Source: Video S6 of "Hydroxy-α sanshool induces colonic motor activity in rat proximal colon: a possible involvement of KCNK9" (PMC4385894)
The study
The authors test how hydroxy-α sanshool, a compound from Japanese pepper, affects movement of the isolated rat colon, and whether TRPV1/TRPA1 or KCNK potassium channels could be involved.

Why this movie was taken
To view the colon's response to allyl isothiocyanate (AITC), a TRPA1 agonist, for comparison with other drugs. A 2-3 cm segment of proximal colon from a male Sprague-Dawley rat is tied at both ends to ports in an organ bath of warm Krebs solution (34-35°C), with intraluminal pressure raised to about 4 cmH2O. Ordinary video, single view, no fluorescent marker. On-screen labels read "Pre" (before drug) and then "AITC 100 uM" (drug added to the bath, serosal side; in the paper's figure, at 3 h). Which end is oral is not marked in the frames shown; playback speed and scale are not given.

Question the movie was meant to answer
Does the shape or movement of the colon segment differ between the two labelled periods, and if so how and where?

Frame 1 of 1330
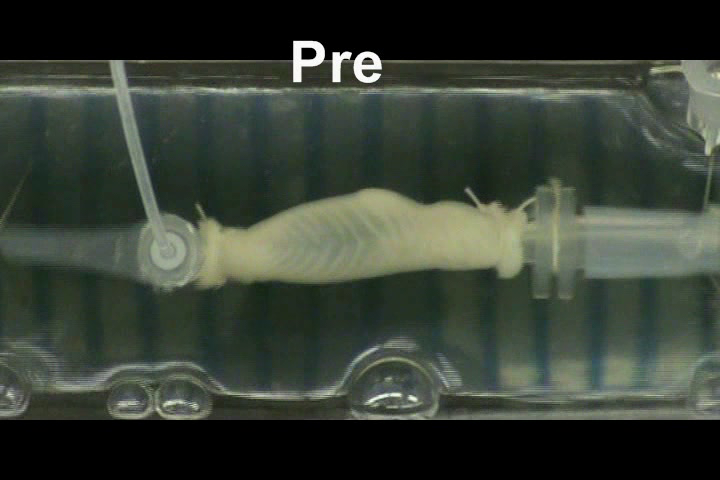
The segment is a short, pressurised tube of rat proximal colon whose wall contains two muscle coats: an inner circular layer that narrows the lumen and an outer longitudinal layer that shortens the tube. Interstitial cells of Cajal pace this muscle, and the enteric neurons between the layers excite or inhibit it, so even without brain or spinal input an isolated colon can produce rhythmic ripples and larger propagating contractions. The 4 cmH2O of luminal pressure stretches the wall, which normally recruits these reflexes, while the tied ends limit overall shortening. The experiment will add AITC, which opens TRPA1, a cation channel known from other work on sensory nerve endings and enterochromaffin cells; calcium entry there could release transmitters or serotonin that alter muscle tone, though at 100 µM direct effects on muscle are also possible.

Before drug, the muscle holds uneven tone. The middle is relaxed enough for fluid to distend it, and the stretched wall there is translucent, revealing the oblique, herringbone mucosal folds typical of rat proximal colon. Toward the flanged port the tube is narrower and opaque, with a shallow notch beside the bulge, probably contracted circular muscle. One frame cannot show whether this constriction is moving or standing.

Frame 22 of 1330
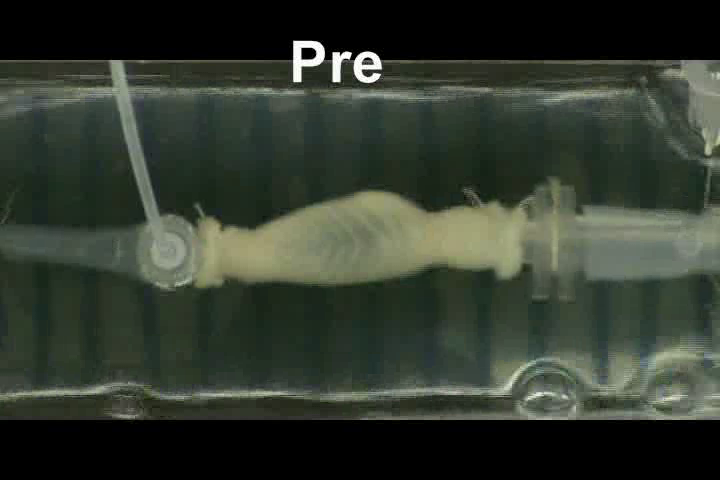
The circular muscle near the flanged port is tightening, so this end already contracts on its own before any drug. The shallow notch beside the bulge deepens gradually, most clearly in the second half of the interval, and by the end indents both sides of the wall, as expected of a ring of circular muscle narrowing the lumen. It stays at nearly the same place, so for now it behaves as a local constriction rather than a travelling wave.

The middle stays relaxed and distended, its mucosal folds still showing through. Its shoulder toward the other port narrows slightly and turns more opaque, leaving the bulge more compact and suggesting milder contraction there too. The bulge does not clearly widen, so some displaced fluid may have left through a port, though a single view cannot settle the volume. Pacemaker-driven activity or stretch-evoked enteric excitation could each drive the tightening; the movie cannot separate them.

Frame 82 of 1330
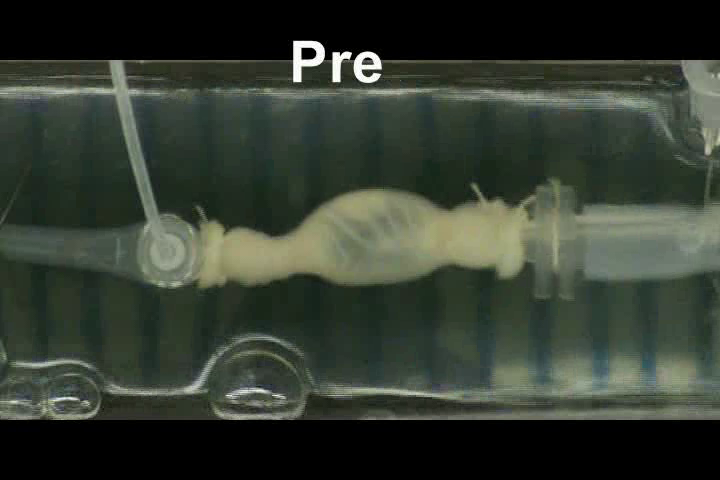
Circular muscle contraction on the side of the bulge away from the flanged port is now spreading along the segment, confirming the mild tightening suspected there earlier. A shallow neck near the tie deepens into a ring while its leading edge advances over the tapering shoulder, most clearly in the second half of the interval. The wall behind it stays opaque but rounds out slightly, as expected if muscle there eases as the ring moves on.

The bulge becomes shorter and rounder, and its wall more translucent with its mucosal folds farther apart, so displaced fluid is probably stretching relaxed muscle ahead of the ring. The constriction near the flanged port sharpens early, then partly eases while staying nearly in place.

The movement thus looks like the start of a slow propagating contraction. Excitation behind with inhibition ahead would fit a peristaltic reflex, but coupled pacemaker activity could also spread this way. With the oral end unmarked, its direction cannot be named.

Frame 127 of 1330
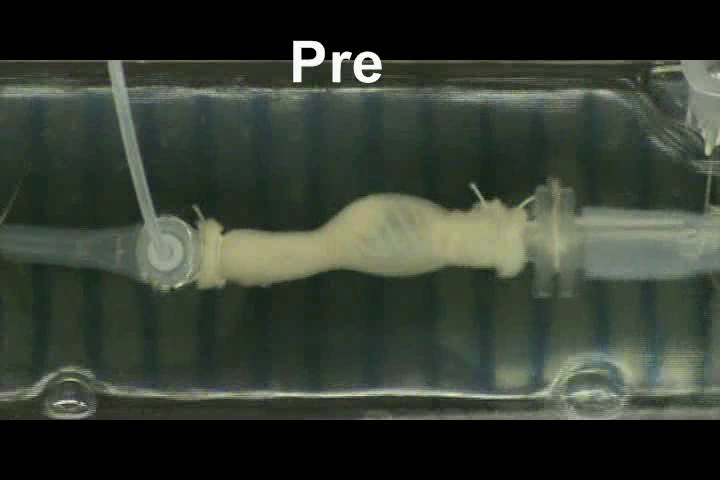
The contraction that began near the unflanged tie keeps travelling, which supports a propagating wave rather than a fixed constriction. Its neck moves steadily toward the flanged port and eats into the shoulder of the bulge. Behind it, circular muscle relaxes enough for the former neck to refill into a nearly even tube, still opaque and much narrower than the bulge, so this muscle probably retains tone.

The bulge now shrinks in width as well as length, its wall turns more opaque and its mucosal folds crowd together. Muscle ahead of the neck is therefore no longer simply being stretched; it is probably beginning to contract, or recoiling as fluid leaves. Some fluid may slip back through the incompletely closed neck, and some may exit through a port, since the short stretch beside the flanged port narrows too instead of filling. The notch there becomes less distinct as its surroundings even out. All of this is spontaneous, pre-drug activity.

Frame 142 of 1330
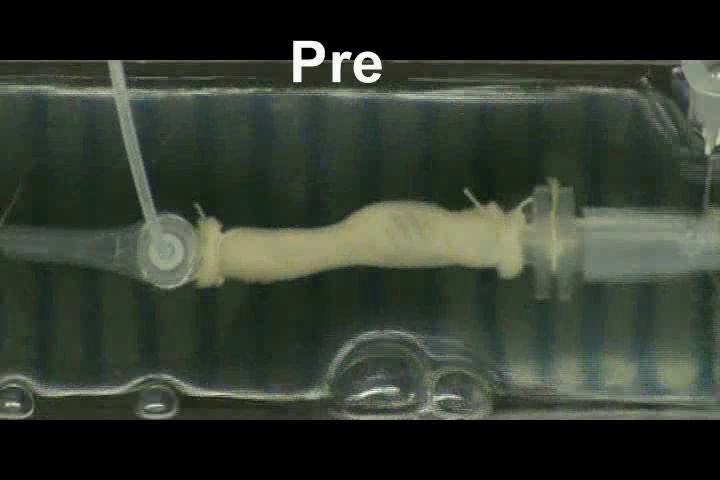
Circular muscle around the former bulge is now probably contracting over a broad stretch, so the wave is emptying this region rather than pinching it off. The bulge loses roughly a fifth of its width, steadily across the interval. Its wall turns more opaque and its mucosal folds fade, as expected when a stretched wall thickens. The neck advances a little further toward the flanged port without becoming tighter, and the tube behind it stays about the same width.

Because neither end swells enough to account for the lost width, some fluid has probably left through a port, with luminal pressure rising above the outflow resistance; a single view cannot exclude a shape change in depth. Once fluid leaves, elastic recoil would also narrow the wall, so active shortening is not proven. The boundary between bulge and flanged end smooths out, consistent with the front reaching that side or with tone evening out there. This is still pre-drug activity, giving the baseline for AITC.

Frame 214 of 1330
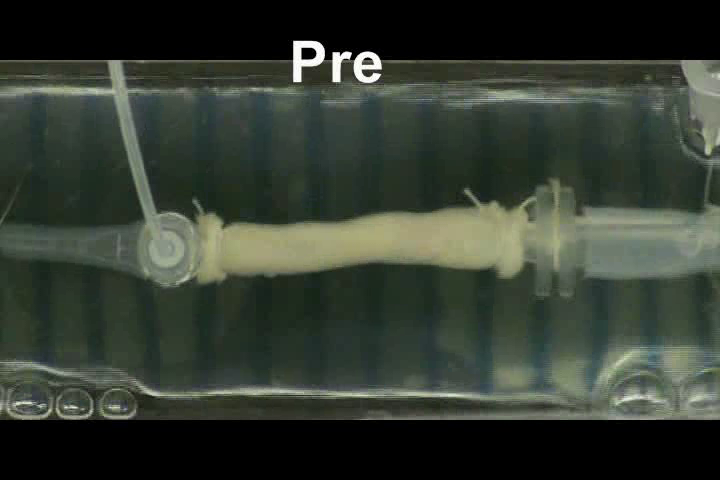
The propagating contraction has now swept through the former bulge, and the colon settles into a nearly even, narrow tube. Most of the emptying happens in the first third of the interval: the bulge flattens, its last visible mucosal folds disappear, and the notch beside the flanged end is lost. The middle is now about half as wide as at its fullest. The displaced fluid has probably moved toward, and partly out through, the flanged port, since the other end does not swell.

Change is then much slower, and a small rhythm becomes visible on top of the tone: bands of wall narrow and widen by a few percent about every 30 frames. In rat colon, such shallow ripples follow large propagating contractions, share the slow-wave frequency of the interstitial cells of Cajal beneath the circular muscle, and persist when nerves are blocked (PMC3618275), so they are probably pacemaker-driven here.

If the luminal pressure was maintained, relaxed wall should refill, so the persistent narrowness favours active tone over simple recoil. Before AITC, the segment can therefore shift from locally distended to evenly toned; whether it relaxes and repeats remains to be seen.

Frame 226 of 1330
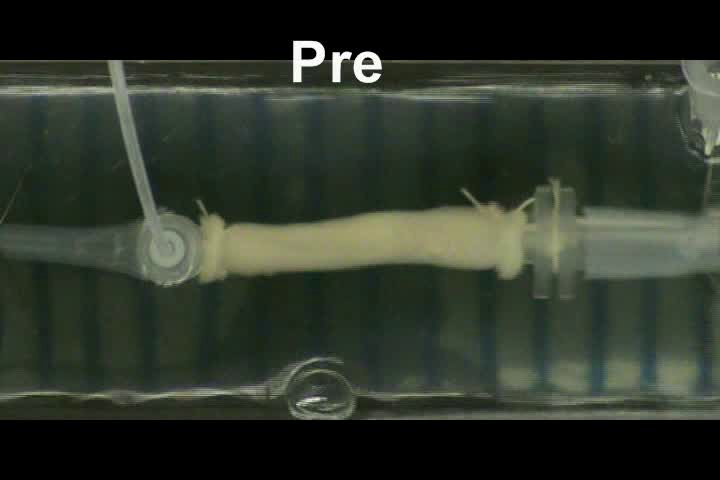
The colon holds the evenly toned state reached after the propagating contraction. No new ring forms, the wall stays narrow and opaque along its whole length, and no mucosal folds show through. The one consistent change is that the former bulge widens by roughly a tenth while the rest keeps its width, so the gentle undulation in the middle smooths out and the outline tapers more evenly. That step is little larger than the ripples already present and takes less than half of one ripple cycle, so it is probably the relaxing phase of a ripple, perhaps with the first slight refilling; a small bend or twist could contribute.

If luminal pressure was maintained, the near absence of refilling fits continued circular muscle tone, but the interval is brief. It adds a quiet phase to the pre-drug baseline, so a narrow, almost still segment after AITC would not by itself indicate a drug effect.

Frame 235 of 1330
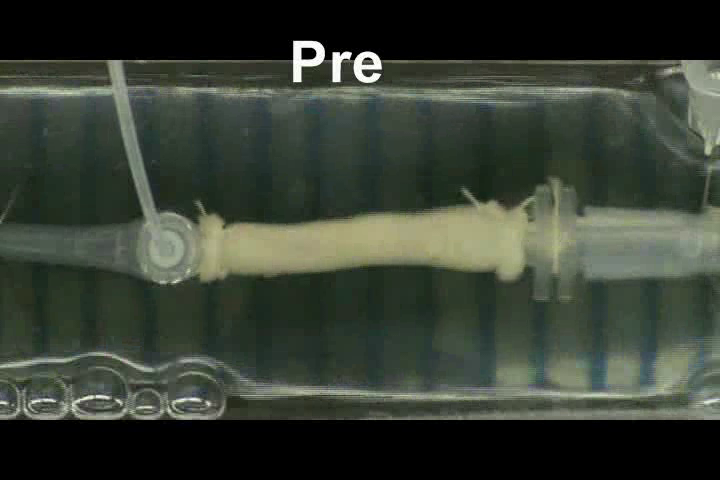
The colon stays in its evenly toned, narrow state, with no visible contraction or relaxation beyond the small shifts between neighbouring frames. The former bulge does not refill, no ring forms at either tie, and the wall remains opaque with no clear mucosal folds, so circular muscle is probably still holding tone against the luminal pressure. The obvious movement is gas bubbles in the bath, not the tissue.

This slightly lengthens the quiet phase after the propagating contraction. The interval is too brief to tell whether excitatory input is still sustaining the tone or the muscle is simply slow to relax.

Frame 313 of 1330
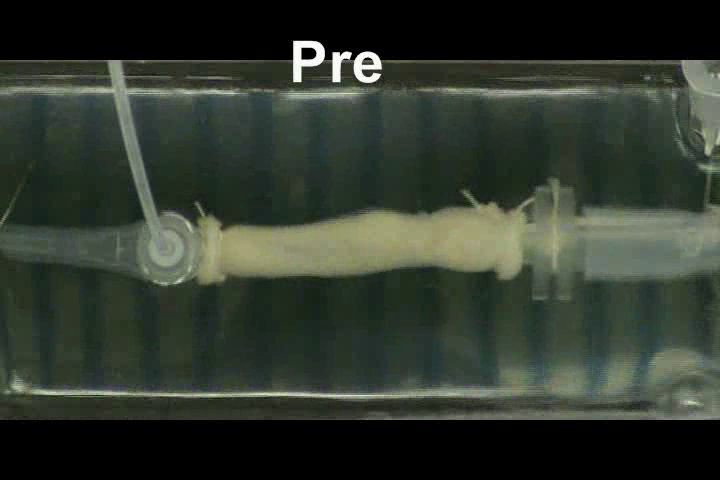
The quiet phase is ending: circular muscle in the middle slowly relaxes and the former bulge widens by roughly a sixth, with a faint greyish patch where the wall is probably thinning over fluid, though no distinct mucosal folds are visible yet. A narrow band beside the flanged stretch does not take part. It keeps almost the same width throughout, so the shallow waist that appears there is produced by its neighbours filling while it holds its tone. It lies close to where the pre-wave notch was, so this site may be prone to sustained local contraction, through either local pacemaker activity or enteric excitation.

The filling is not smooth. The ripples continue at about one every 30 frames, nearly in step within each band of wall and only a few percent deep, so pacemaker activity probably persists while the stronger tone fades. This early recovery without drug supports the idea that the narrow state was reversible muscle tone, and suggests that the baseline may cycle between emptying and refilling.

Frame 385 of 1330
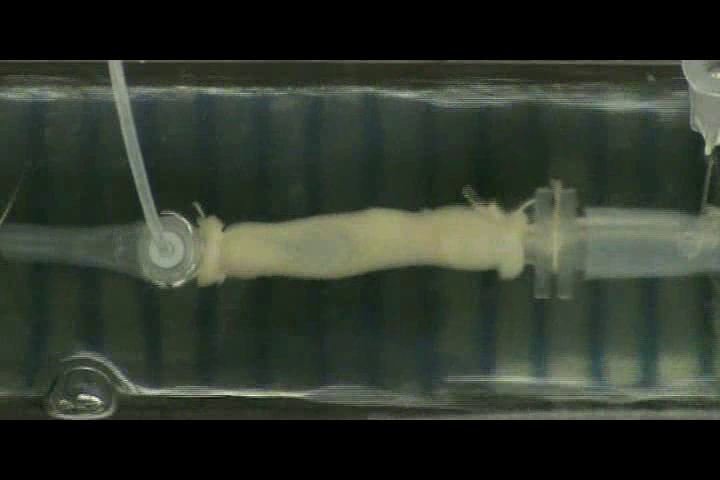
The colon is slowly refilling as circular muscle continues to relax, with no new propagating contraction. On the unflanged side of the middle the tube widens by roughly a sixth, and the greyish patch grows and becomes clearer there, as expected of wall thinning over pooled fluid, although distinct mucosal folds have not reappeared. Refilling is far from complete: by the end the middle is only about two thirds as wide as at its fullest before the contraction.

The band beside the flanged stretch keeps nearly its earlier width, so its muscle still holds tone, and the waist looks broader mainly because the outline around it changes. Near the unflanged tie the tube stays narrow and opaque, close to where the earlier wave began, with only a slight taper into the widening region and no new ring. The shallow ripples continue at about the same rate.

The "Pre" label has gone, but no AITC label has appeared and the tissue changes smoothly, so nothing here can be attributed to the drug.

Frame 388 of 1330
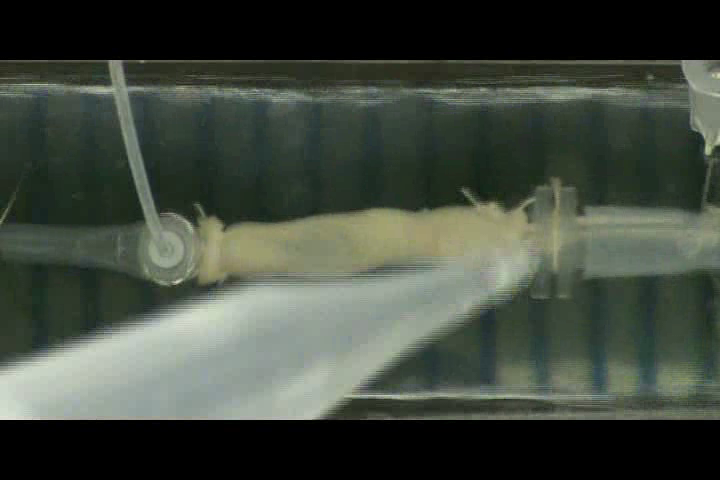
The colon itself has not visibly responded: it is still in the slow refilling state, with the same greyish patch where the wall is probably thinning over fluid, and no new ring along the visible upper margin. What changes is its surroundings. A blurred, pale tapering object, probably a pipette, swings in with its tip near the flanged end and hides part of the lower margin, so widths there cannot be judged.

This is probably AITC being added to the bath, although no drug label has appeared and delivery itself cannot be seen. From the serosal side, AITC would have to mix through the Krebs solution and cross the longitudinal muscle to reach the myenteric neurons, and go deeper to reach the mucosa. In other work it activates TRPA1 by covalently modifying its cysteines. A very early response near the flanged end could instead reflect touch or fluid flow, since gut muscle and enteric neurons are mechanosensitive.

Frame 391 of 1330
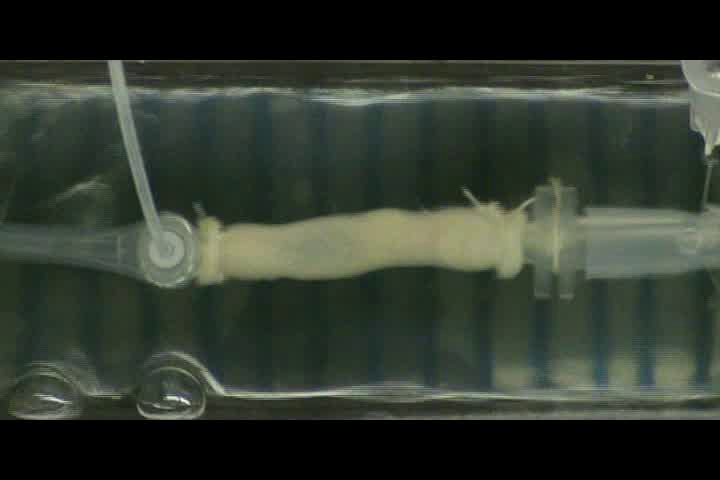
The colon has not visibly responded. It keeps the partly refilled state it had before the pipette-like object entered, and now that the object has gone, both margins can be followed again. The segment is widest around the greyish patch, where relaxed circular muscle is probably letting fluid stretch and thin the wall. It stays narrower and opaque toward the unflanged tie, and the shallow waist beside the flanged stretch persists without tightening into a ring. The upper and lower contours undulate slightly out of step, so part of this shape may be a gentle bend rather than local muscle tone.

The flanged end shows no local constriction after the object's approach, so touch or fluid flow did not evoke an obvious immediate contraction. If AITC was delivered, the lack of change says little about its effect: only a few frames have passed, and the drug would still need to mix, penetrate the wall and engage its targets. No drug label is shown yet.

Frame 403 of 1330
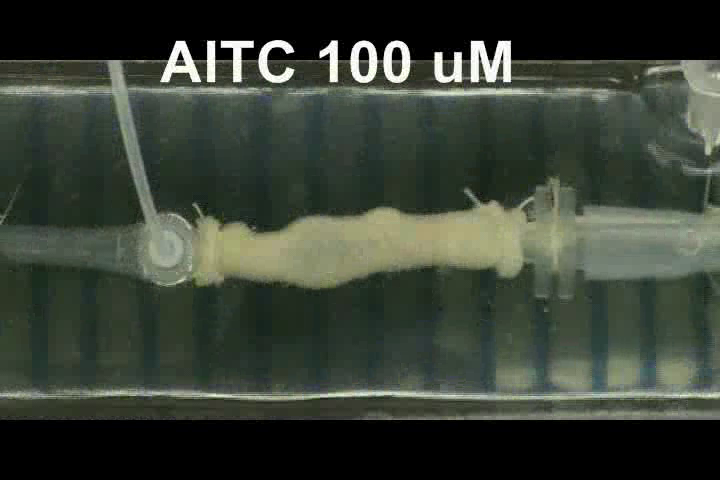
The colon now carries several separate zones of circular muscle tone. In the first AITC-labelled frames, a neck indents both sides a short way from the unflanged tie, leaving a small rounded pouch against the tie, and the flanged stretch is slightly narrower. Between them the region with the greyish patch bulges wider, as expected if fluid displaced from contracting zones stretches relaxed muscle.

Vigorous bubbling, probably used to mix the drug, agitates the bath first, and through it the visible part of the colon keeps nearly its earlier shape. The foam then vanishes, the label appears and the bulge jumps by about an eighth of its width all at once, more than the muscle changes between neighbouring frames elsewhere. Recording was therefore almost certainly cut here, and the latency of the new shape is unknown.

TRPA1-evoked release of excitatory transmitter or serotonin could cause this tightening. However, the spontaneous wave also began near the unflanged tie, so a new baseline cycle, or a mechanosensitive response to agitation, remains equally plausible. In mouse colon, bath-applied AITC at 100 µM instead suppressed motor complexes, and a TRPA1 blocker did not prevent it (PMC7267031).

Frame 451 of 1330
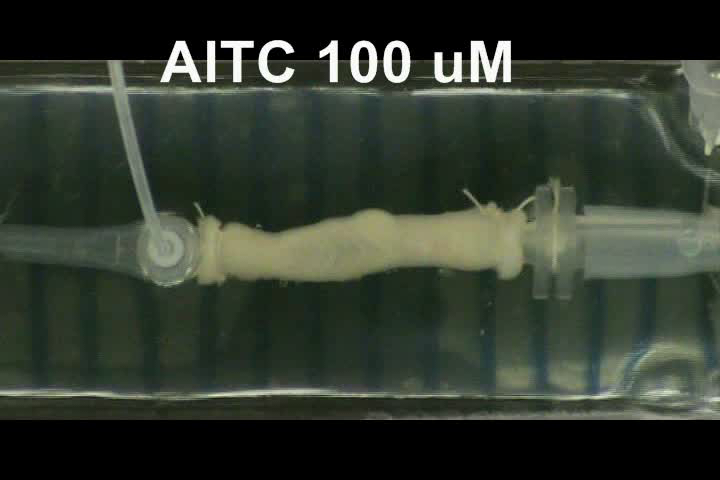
The contraction near the unflanged tie is advancing: the band of narrowed circular muscle lengthens toward the flanged port as its leading edge eats into the bulge. Behind that edge the muscle has not relaxed yet. The pouch against the tie draws out into a longer taper without widening, and the original neck stays as narrow as before. Ahead of it, the bulge flattens and loses width, while its greyish patch shifts toward the flanged port, briefly showing faint oblique mucosal folds before becoming less distinct, so some fluid has probably been pushed that way. The flanged stretch changes little. The upper and lower margins undulate out of step, so bending contributes to the outline.

The origin and direction match the pre-drug wave, although this one starts against a less distended bulge and its rear is slower to let go. Propagating motility therefore persists early in the AITC-labelled period, with no obvious sustained, whole-segment contraction or paralysis. TRPA1 activation could have triggered or altered this wave, but an ordinary baseline cycle explains it equally well.

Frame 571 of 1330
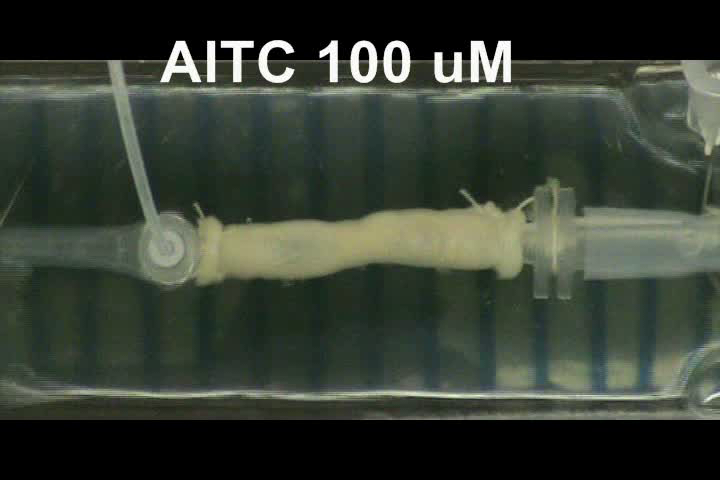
The contraction reaches mid-segment without losing much force. The narrowest point moves steadily toward the flanged port while the muscle there stays closed to about the same calibre, so the middle ends about half an initial bulge wide, as in the pre-drug wave. Early on it sharpens into a notch mainly on one margin, and by the end the narrowing is offset between the two margins, so uneven circular contraction or bending contributes. The flanged stretch widens modestly, consistent with receiving displaced fluid.

Muscle behind the ring lets go in the last third of the interval: the former neck widens by about a quarter and a greyish patch reappears there. The pre-drug wave left its wake narrow for a long time, whereas here the wake refills while the ring is still in mid-segment. Shorter excitation or stronger inhibition could explain that, and one wave cannot establish a drug effect.

Over this, ripples run toward the flanged port about every 30 frames, the rate seen before drug, but now up to about twice as deep near the initiation site. That favours an unchanged pacemaker acting on more excitable or less toned muscle.

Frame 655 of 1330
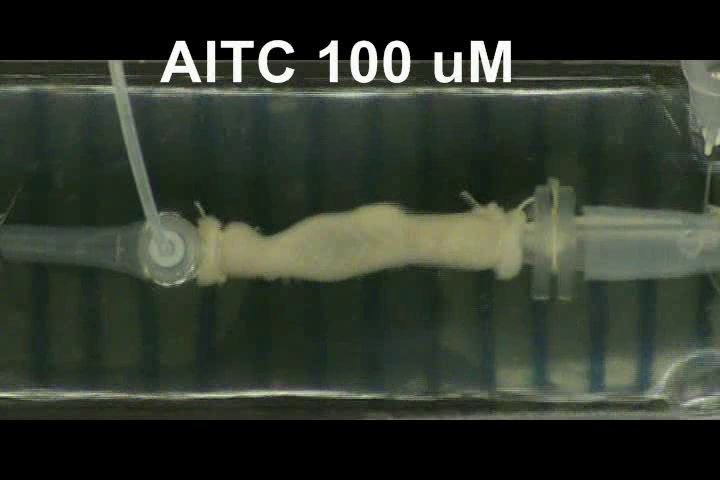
The colon finishes one contraction and begins the next, so rhythmic activity continues in the AITC-labelled period. The mid-segment narrowing moves on: as the middle widens, a narrow band appears on the flanged side and tightens about halfway through, probably the same contraction arriving there. Muscle on the unflanged side of it has meanwhile relaxed, and the greyish patch enlarges and extends toward the flanged port, with faint oblique mucosal folds by the end, as expected of wall thinning over pooled fluid. The small shape fluctuations early on are ripples, still about 30 frames apart.

In the last quarter of the interval, circular muscle near the unflanged tie tightens into a clear neck, leaving a small pouch against the tie. With both sides narrowed, displaced fluid probably helps distend the middle.

This arrangement closely repeats the shape seen when the AITC label first appeared, and the neck forms where the earlier waves began. That favours a recurring initiation site, perhaps paced by interstitial cells of Cajal or triggered by stretch-evoked enteric reflexes, over a single response to drug addition or bath agitation. Whether this neck will propagate is not yet visible.

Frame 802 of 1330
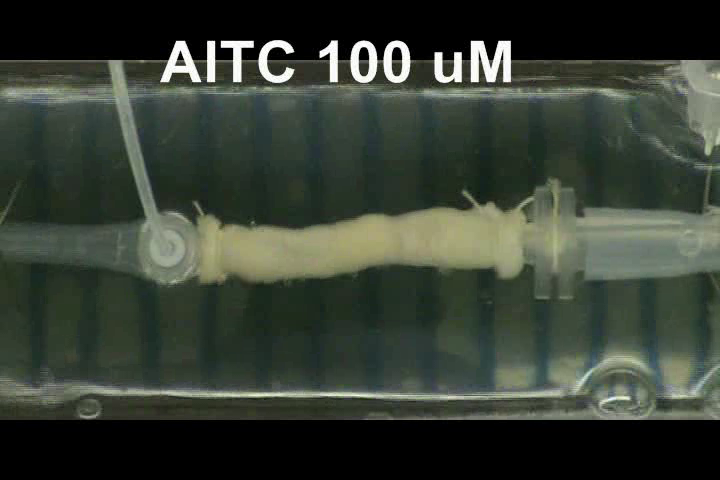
The colon completes another emptying contraction in the AITC-labelled period. For the first half of the interval circular muscle stays clenched in a neck near the unflanged tie, creeping only a little toward the flanged port, while the wall ahead fills and its mucosal folds become clearer. Shortly after mid-interval the bulge then collapses quickly along its whole length and its folds fade, while the flanged stretch widens, so that muscle probably yields to displaced fluid. The near-simultaneous collapse looks less like a travelling ring than like broad contraction, or recoil once fluid could leave. Behind it, the former neck widens late and merges with the pouch into a fuller tube.

The colon ends narrow and opaque along most of its length, with a faint greyish patch toward the unflanged end and a shallow waist beside the still wider flanged stretch. This resembles the pre-drug post-wave state in calibre, but the middle loses only about a quarter of its width here, against about half before drug, because it started much less full. Initiation site, direction and emptying remain intact, although a change in rhythm or force cannot be excluded.

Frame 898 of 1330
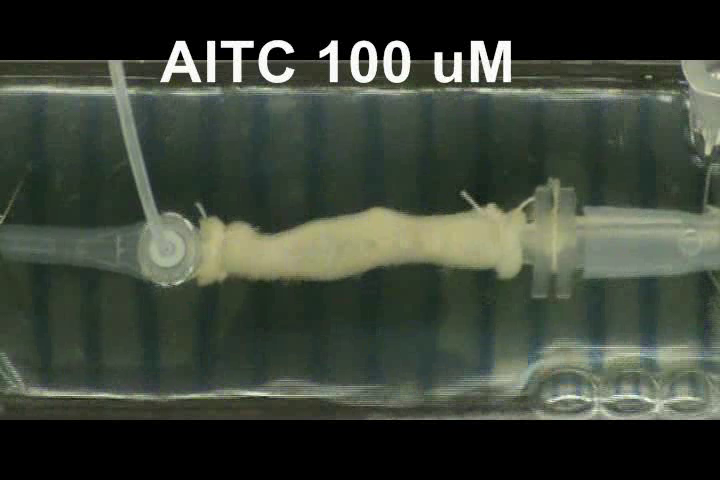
The colon leaves its narrow post-wave state and begins another contraction near the unflanged tie, the third seen there in the AITC-labelled period. For roughly the first half of the interval no lasting ring forms. Instead, ripples pass along the wall toward the flanged port about every 30 frames, each briefly indenting one margin and then letting it round out again. With little stronger tone to mask it, this probably shows the slow-wave pacemaker driving circular muscle directly. In the second half a neck near the tie no longer opens between ripples, leaving a small pouch behind it, so a slower, stronger contraction has been added to the fast rhythm.

Beyond this neck, the middle widens by about a sixth and its greyish patch extends toward the flanged port, as expected of relaxing muscle filling with fluid. The flanged stretch narrows modestly and probably supplies some of that fluid.

This neck forms before the middle regains the full distension and clear folds seen in the first frames, so marked stretch is not needed to start it, although milder stretch could still trigger enteric reflexes. The recurrence argues against AITC abolishing rhythmic activity.

